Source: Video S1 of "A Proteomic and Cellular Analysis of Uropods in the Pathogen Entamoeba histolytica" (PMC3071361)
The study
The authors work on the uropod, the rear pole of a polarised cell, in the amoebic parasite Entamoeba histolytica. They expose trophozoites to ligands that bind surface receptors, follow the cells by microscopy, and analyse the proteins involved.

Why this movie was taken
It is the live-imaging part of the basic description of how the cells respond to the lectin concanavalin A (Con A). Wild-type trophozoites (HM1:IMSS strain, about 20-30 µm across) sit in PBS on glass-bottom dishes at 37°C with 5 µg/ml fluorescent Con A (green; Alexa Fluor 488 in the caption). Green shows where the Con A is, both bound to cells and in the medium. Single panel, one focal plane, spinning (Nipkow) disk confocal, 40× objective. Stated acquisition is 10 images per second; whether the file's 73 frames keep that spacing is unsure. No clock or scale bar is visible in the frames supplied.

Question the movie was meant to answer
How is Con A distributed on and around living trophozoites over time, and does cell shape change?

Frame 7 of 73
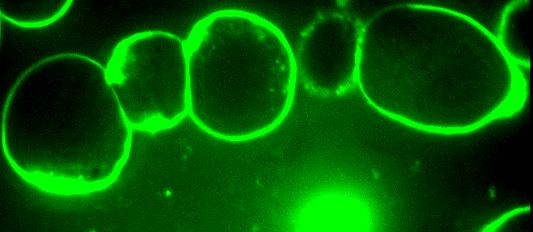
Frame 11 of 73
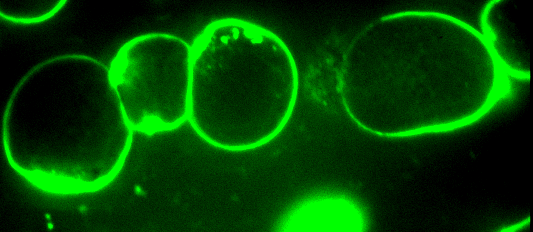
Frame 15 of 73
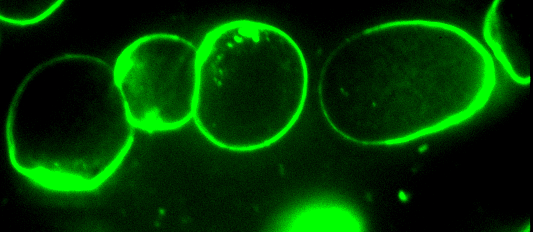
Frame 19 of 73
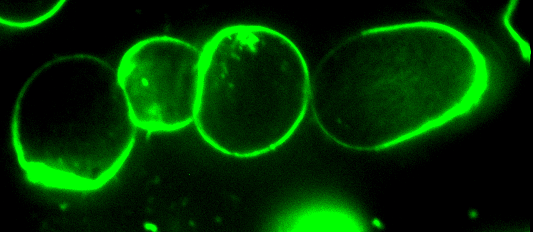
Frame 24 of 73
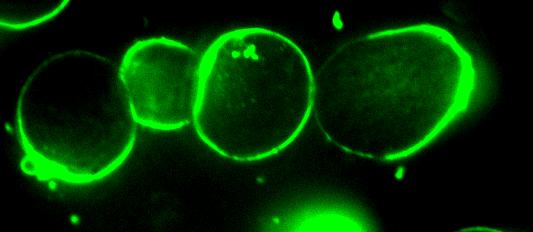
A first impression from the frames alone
An abrupt Con A boundary stays nearly fixed while the cell moves past it. Seen: the label does not grade smoothly from rear to front. It ends in a sharp step on the upper flank and a similar step on the lower flank. While front and rear both advance, these edges move much less over the dish. Established: crosslinked surface glycoproteins in Entamoeba are moved rearward by actomyosin. Inference: simple dilution or diffusion should give a gradient, so a step held almost still suggests a barrier. It could be a cortical domain edge, a substrate adhesion, a gel-like Con A network with its own edge, or unlabelled membrane inserted just ahead of it. Near-stationary behaviour in the dish frame is what treadmilling past an adhesion or balanced retrograde flow would give.

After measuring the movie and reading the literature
Lectin cap edges stay only partly still
In one amoeba, the bright lectin coat ended in a clear step on each side; the lower step roughly kept its place along the cell surface while the front stretched ahead, but the upper step moved forward with the cell, so the movie gives no good evidence for a barrier and its cause is untested.

The tests that would decide the mechanism cannot be run: there is one movie, one clipped channel, one plane, and no marker of lipid, cortex or adhesion. What follows concerns one cell.

Con A cross-links sugars on the surface of Entamoeba, and the cell gathers the complexes at its rear. The first reader saw the label end abruptly on both flanks of a large crawling cell and took the nearly fixed edge to suggest a barrier.

The steps are there, on 2 of 2 flanks. Integrated label rises 5.3-fold and 3.5-fold at the edge and only about 1.3-fold further back. They are several times wider than the blur, and by one common method their widths overlap those of two other cells, so unusual sharpness is not shown.

Stillness holds on 1 of 2 flanks. Over frames 11-24 the lower edge moved between -6 and +11 px along the membrane depending on cut-off, while it was carried 24 px sideways by the bulging cell. The upper edge travelled about 25 px forward with the cell in frames 10-18, then stalled while the front was stopped by a neighbour and the rear drew in. The cell therefore did not simply slide past two fixed edges: it extended, then retracted.

The lower step appeared over frames 8-12 as a smooth lobe swelled from a front that had been continuously labelled. The upper step existed from frame 1, within a zone touched by another cell. Different histories make a single shared barrier less likely. Later, patches of label lay ahead of the lower edge and gaps opened behind it. This fits the margin of a slowly mixing cross-linked sheet with weakly labelled membrane exposed in front, which I put at about 50%.

Several results weaken that reading. The gaps partly refilled at frame 33, where the image changes abruptly, so lasting tearing is not established. In frames 24-32 the lower edge went back as far as the upper went forward, as a turning or tilting cell would show. Bare and capped arcs did not change steadily. Texture on the upper flank moved rearward after frame 18, which leaves local retrograde flow possible there. Adhesion and a cortical domain edge are disfavoured, not excluded.

The source paper reports the bare front and labelled rear, and its Figure 1A shows this cell; it does not describe the edge. Dictyostelium work already shows surface markers holding position during movement. This is an ordinary capping boundary, measured more closely, with an unexplained difference between its two sides.

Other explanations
1. Turning, tilting or focus change of a cell with a fixed cap (about 20%). For: opposite edge shifts in frames 24-32, abrupt change at frame 33, blur by frames 36-40. Against: in frames 10-18 only the upper edge moved much; the bare front stays a thin line of 3.25-3.75 px at frames 15-22. No z-data.

2. Cortical domain edge or barrier (about 12%). For: both flanks step; a rear actin sheath absent from protrusions is known in Dictyostelium (PMC4598863). Against: patches ahead of and gaps behind the edge; unequal edge motion. No cortex marker, so not excluded.

3. Adhesion holding the lower edge (about 8%). For: small motion along the membrane. Against: 24 px sideways motion; the upper edge advanced about 25 px. Focal height unknown.

4. Balanced retrograde flow (about 5%). For: upper-flank texture moves rearward after frame 18 and a faint feature runs into the edge at frames 25-29. Against: lower-flank patches move forward. Not excluded for the upper flank.

5. Clipping alone (about 5%). Against: 3.5-5.3-fold step in integrated intensity, though clipping also limits that measure.

Compatible with the best reading: upper edge set by contact with a neighbour. In frames 1-3 the step lies inside the contact zone, roughly 13-20 px in front of the neighbour's rear side, read by eye. This suggests shielding or clearing under contact but the match is not exact.

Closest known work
Nearest: PMC3071361 (opened), the source: same cell, same bare front and labelled rear. Left as new: only the measured position and width of the edges in this one cell.
PMC12849310 (opened at passages): detached Dictyostelium with cortical flow but stationary membrane and attached beads; it cites beads on migrating cells as stationary over the substratum. Same idea of a surface marker holding still; no lectin cap.
PMC3770602 (opened at passages): Dictyostelium cAR1 marks stay in the cell's frame while lateral projections stay over the substratum. No cross-linking.
PMC5636814 (opened at passages): bleached lipid zones move rearward relative to flattened Dictyostelium. No lectin.
PMC4598863 (opened at passages): rear actin sheath absent from protrusions; supports the domain-edge rival.
PMC10217974 (opened at passages): states that Entamoeba polarises by blebbing then pseudopod growth, citing Maugis 2010 (not opened).
PMC5986921 (opened at passages): nothing on cap edges.
Classic capping papers were not reached, so priority cannot be claimed.

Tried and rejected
Permanent tearing of the cap, my first reading, was downgraded after the gaps partly refilled at frame 33. 'Sharper than in other cells' was dropped: same-method widths overlap. A graded patch speed ahead of the edge was dropped: about 4 hand-linked tracks do not show it cleanly. The fixed-threshold edge tracker failed on the lower flank before frame 16 and was replaced by arc profiles. Peak-intensity width was replaced by integrated width because of clipping. Texture correlation in frames 18-23 is weak (2 of 5 pairs above null on each flank). Stage drift was rejected. No duplicate frames: all 72 consecutive differences are non-zero.

